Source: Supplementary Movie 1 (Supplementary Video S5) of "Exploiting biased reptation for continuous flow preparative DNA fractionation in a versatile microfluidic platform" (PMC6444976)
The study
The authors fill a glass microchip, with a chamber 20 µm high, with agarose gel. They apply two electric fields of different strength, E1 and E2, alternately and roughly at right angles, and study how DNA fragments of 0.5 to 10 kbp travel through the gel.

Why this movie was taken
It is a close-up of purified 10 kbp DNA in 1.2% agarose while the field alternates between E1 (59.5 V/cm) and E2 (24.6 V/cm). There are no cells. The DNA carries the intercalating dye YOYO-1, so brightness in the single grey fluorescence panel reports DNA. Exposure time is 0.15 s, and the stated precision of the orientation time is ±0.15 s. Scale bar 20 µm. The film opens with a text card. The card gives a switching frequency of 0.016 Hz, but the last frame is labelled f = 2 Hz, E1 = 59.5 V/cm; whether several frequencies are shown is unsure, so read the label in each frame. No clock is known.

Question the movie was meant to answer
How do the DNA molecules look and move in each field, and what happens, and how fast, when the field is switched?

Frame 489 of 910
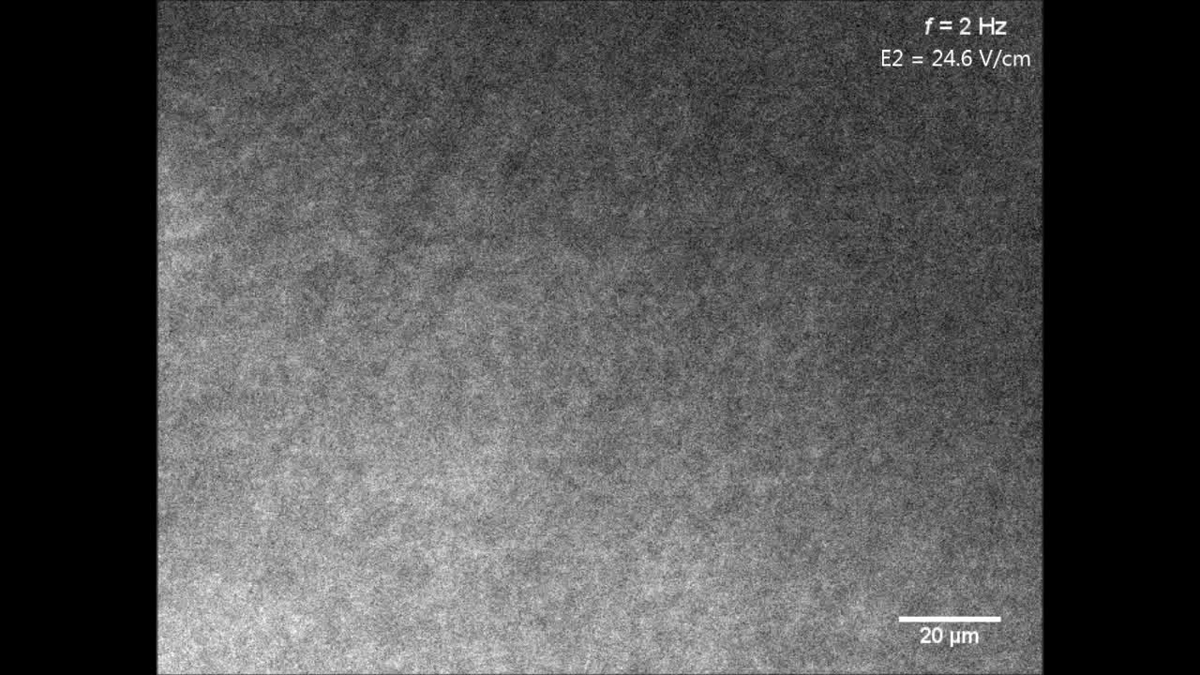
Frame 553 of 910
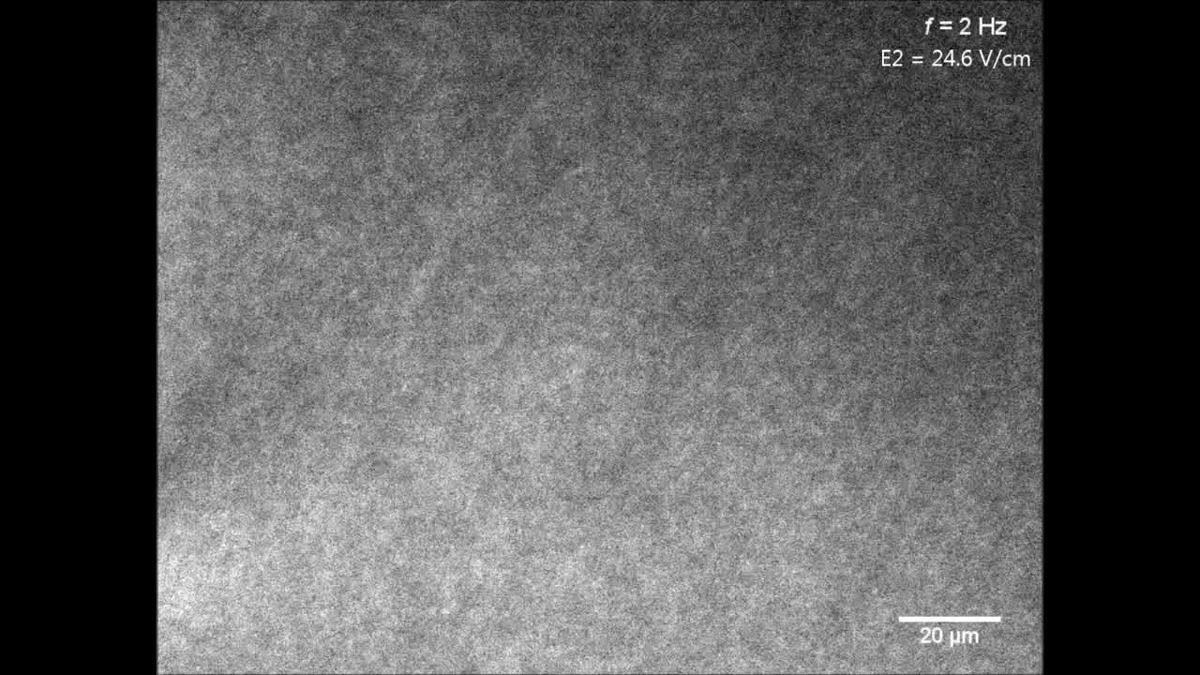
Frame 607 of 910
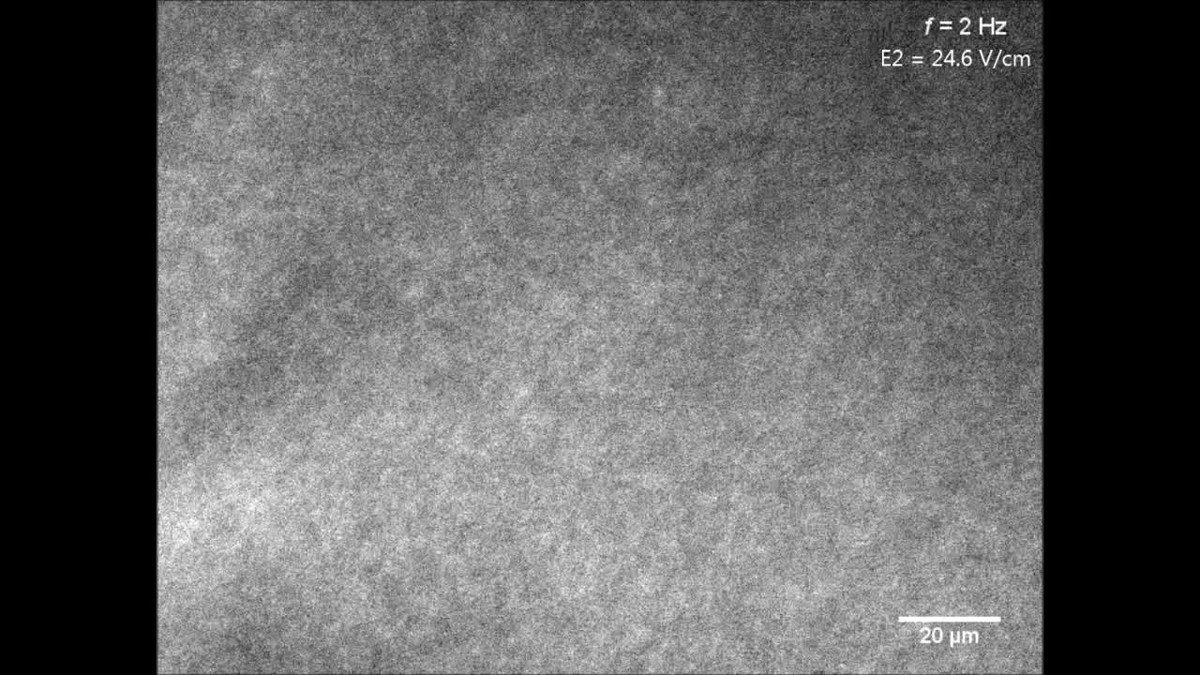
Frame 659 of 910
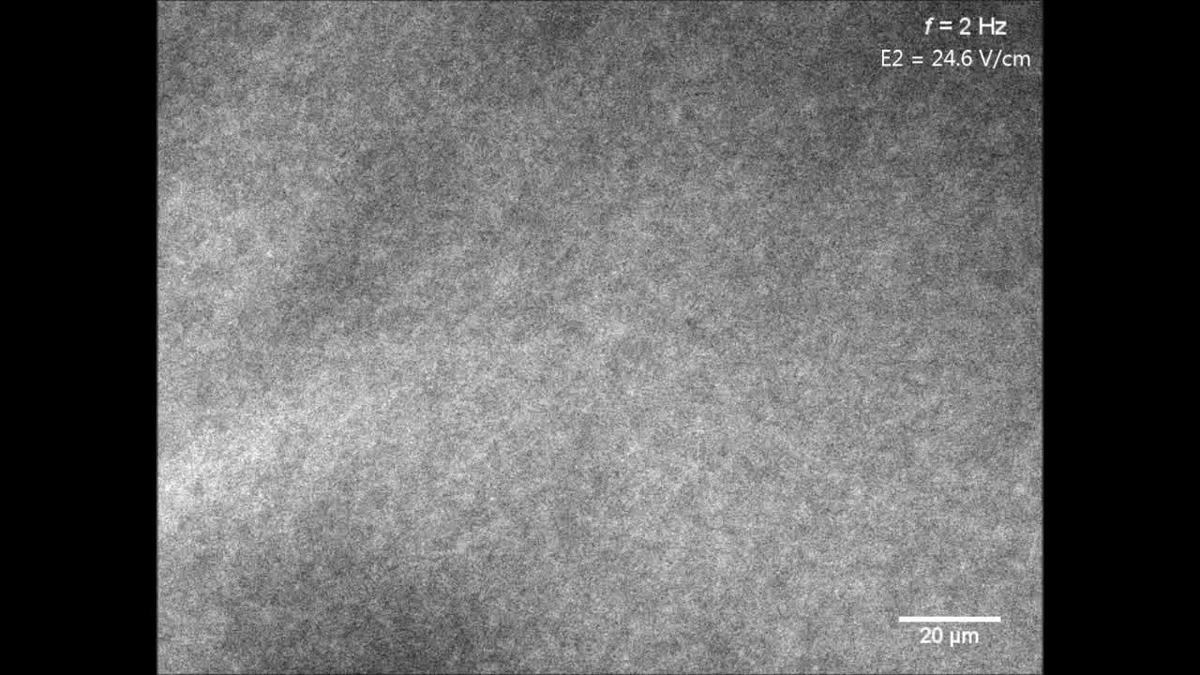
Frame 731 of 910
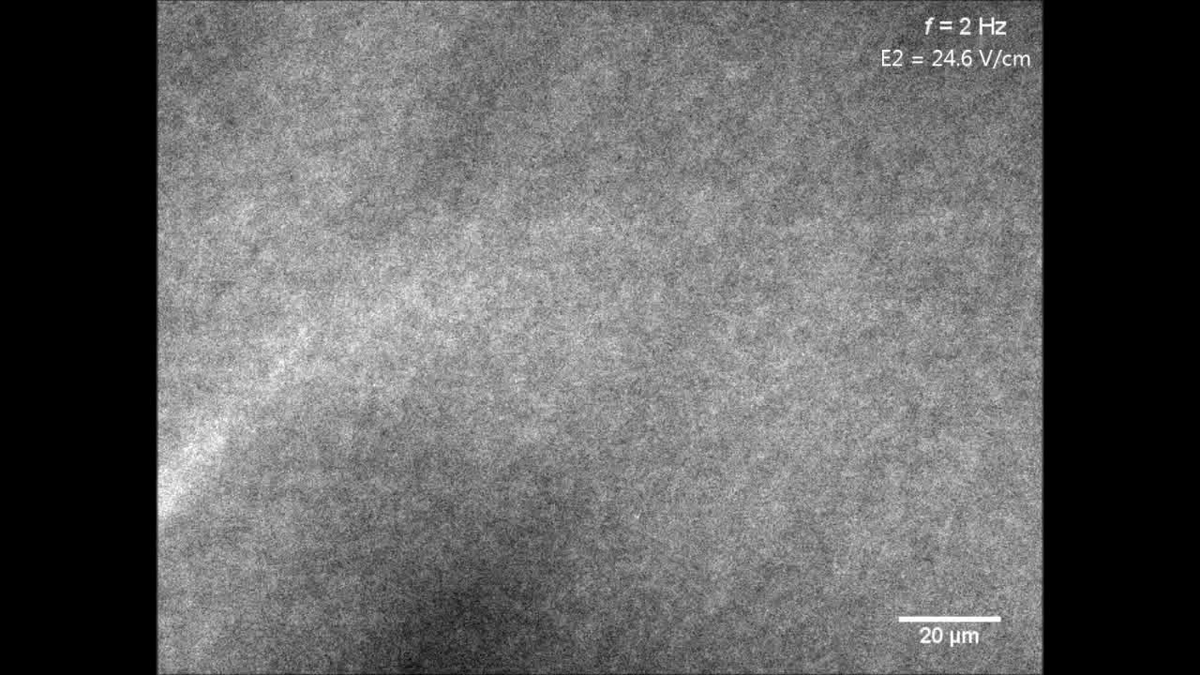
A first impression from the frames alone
The turn may take a fixed distance (about one chain length), not a fixed time. The DNA turns more slowly into E2 (about 10-14 movie frames at 0.3-0.4 µm per frame) than into E1 (about 4 frames, reaching four-fifths of about 2.4 µm per frame). Multiplying my earlier measurements gives roughly 3-6 µm travelled during either turn, the same order as one extended 10 kbp chain (about 3.4 µm, up to a third longer with YOYO-1). In reptation a chain must leave its old tube before it is fully redirected, so turning time should scale as length over speed. The asymmetry may then follow from speed alone, without a separate mechanism for weak fields. The distance does not depend on whether each exposure is held for one or two movie frames. The overlap is inference and the turn into E1 is barely resolved.

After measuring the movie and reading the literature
DNA turning distance: paper's own rule, barely tested
After one field switch each way, DNA in the gel turns in a manner that fits a fixed distance of travel better than a fixed time, which is the rule the source paper already states, but the strong-field turn is too fast here to measure its distance.

The decisive test cannot be run: this is one movie with one switch each way, one DNA length, one field pair and no voltage trace. What follows is what one event per direction allows.

A long DNA molecule in a gel lies in a tube of pores. Pulled sideways by a new field, it must crawl out of the old tube, so turning should take about one molecule length divided by speed. The first reader proposed that this explains why DNA turns more slowly into the weak field.

The numbers are partly right. Steady motion is 2.3-2.4 µm per movie frame in the strong field and 0.38-0.39 in the weak one. After the switch to the weak field the heading swings from 158° to about 55-60° over 10-14 movie frames and about 4.3 µm of travel, close to the 3.4-4.5 µm expected of a stretched dyed chain. Into the strong field, orientation is 80% changed in the first exposure after the switch and 95% in the second, with almost 4 µm travelled between. That distance is a bound, and its likeness to the other is no independent support.

The comparison also mixed two yardsticks. Because weak-field motion is six times slower, little leftover velocity swings the heading a long way: at 391-393 about 13% remains, yet the heading is 106°. On one yardstick the turns look similar in time (0.21 then 0.13; 0.17 then 0.07), which speaks against the idea. Fits slightly prefer a common distance over a common time, and a simulated power check says a common time would usually have been noticed: it predicts differences of -9 to -29, whereas the data give +2.7 to +11.8. This leans towards distance, but the strong-field distance could be far shorter, the weak-field decay is not a clean exponential, streaks are partly motion blur (inference), and exposures are missing at four steps.

The idea is not new. The source paper gives turning time as length over mobility times field, says it is shorter in the strong field, and claims optical confirmation. A side result is more useful: it assigns its shorter time (0.24 s) to the switch into the weak field and the longer (0.42 s) to the strong one, opposite to its rule and to the heading turn here; Figure 4 by eye gives about 0.95 and 0.18 s. The figure cited for the optical check is a current plot. These look like editorial slips (inference). No figure plots the turn, and searches found nothing closer. Interest is low.

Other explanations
1. Fixed turning or instrument settling time. For: similar fractions left on the matched velocity criterion. Against: simulation with E2 best-fit values predicts chi2 differences of -9 to -29, data +2.7 to +11.8. Survives only if the E2 orientation constant is near its low edge (0.4-0.6 steps) or decay is not exponential. About 12%.

2. Voltage decay that itself differs between the two switches. Untested; no electrode record. About 10%.

3. Criterion artefact in the asymmetry: E2 motion is so slow that little leftover E1 velocity swings the heading. Shown to contribute: at step 391-393 about 13% of the x-velocity change remains yet the heading is 106° against about 50°. Compatible with any mechanism.

4. Motion blur: in E1 DNA moves 12-24 px per 0.15 s exposure depending on the clock, so streak orientation partly reports velocity (inferred; E1 streak correlation reaches about 20 px). This weakens the orientation fits.

5. Retraction of the E1-stretched chain along its old path. For: about 2.6 µm of leftover drift after 389 (hand sum). Not separable from tube exit. About 13%.

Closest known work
PMC6444976 (source; the only paper opened): same molecule, fields and rule t_or ≈ L/µE, with two reported times. What is left beyond it is only a turn-versus-travel time course from one switch each way, and the remark that its two times seem swapped. It cites Chen et al., Huang et al., Zeng et al. and Åkerman et al. for switchback and DNA reorientation; these were not found or opened. Nine searches returned nothing closer; PMC9041189 (openPFGE), PMC9690220 (agarose anisotropy) and PMC11322999 (micelle-tagging) were seen as search entries only, not opened, and their abstracts do not report DNA turning after a field switch. Classic pulsed-field models with length-over-speed turning are recalled from memory and untested.

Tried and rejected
Frame repeats: high-pass noise correlation between kept frames is only 0.02-0.05, so kept frames are separate exposures; whether skipped frames duplicate them cannot be checked. Structure tensor on raw frames had a fixed horizontal bias; replaced by mean-subtracted, band-passed tiles, where the E1 (0.13,-0.07) and E2 (0.01,0.04) plateaux separate, a working positive control. Captions (blank at 385, E2 from 387; E1 from 787) were not used as switch times; motion puts the switches near 388-389 and 788-789. A single exponential fits the E2 velocity poorly, so its narrow interval is not trusted. Smaller correlation windows move the mixed step 387-389 from -17.6 to -12 px, so mixed steps were down-weighted. My earlier verdict 'cannot tell' was changed to 'partly supported' after the power check. No absolute clock adopted: 0.078 and 0.156 s per movie frame both remain possible; doubled-only jumps favour one exposure per two movie frames, weakly.

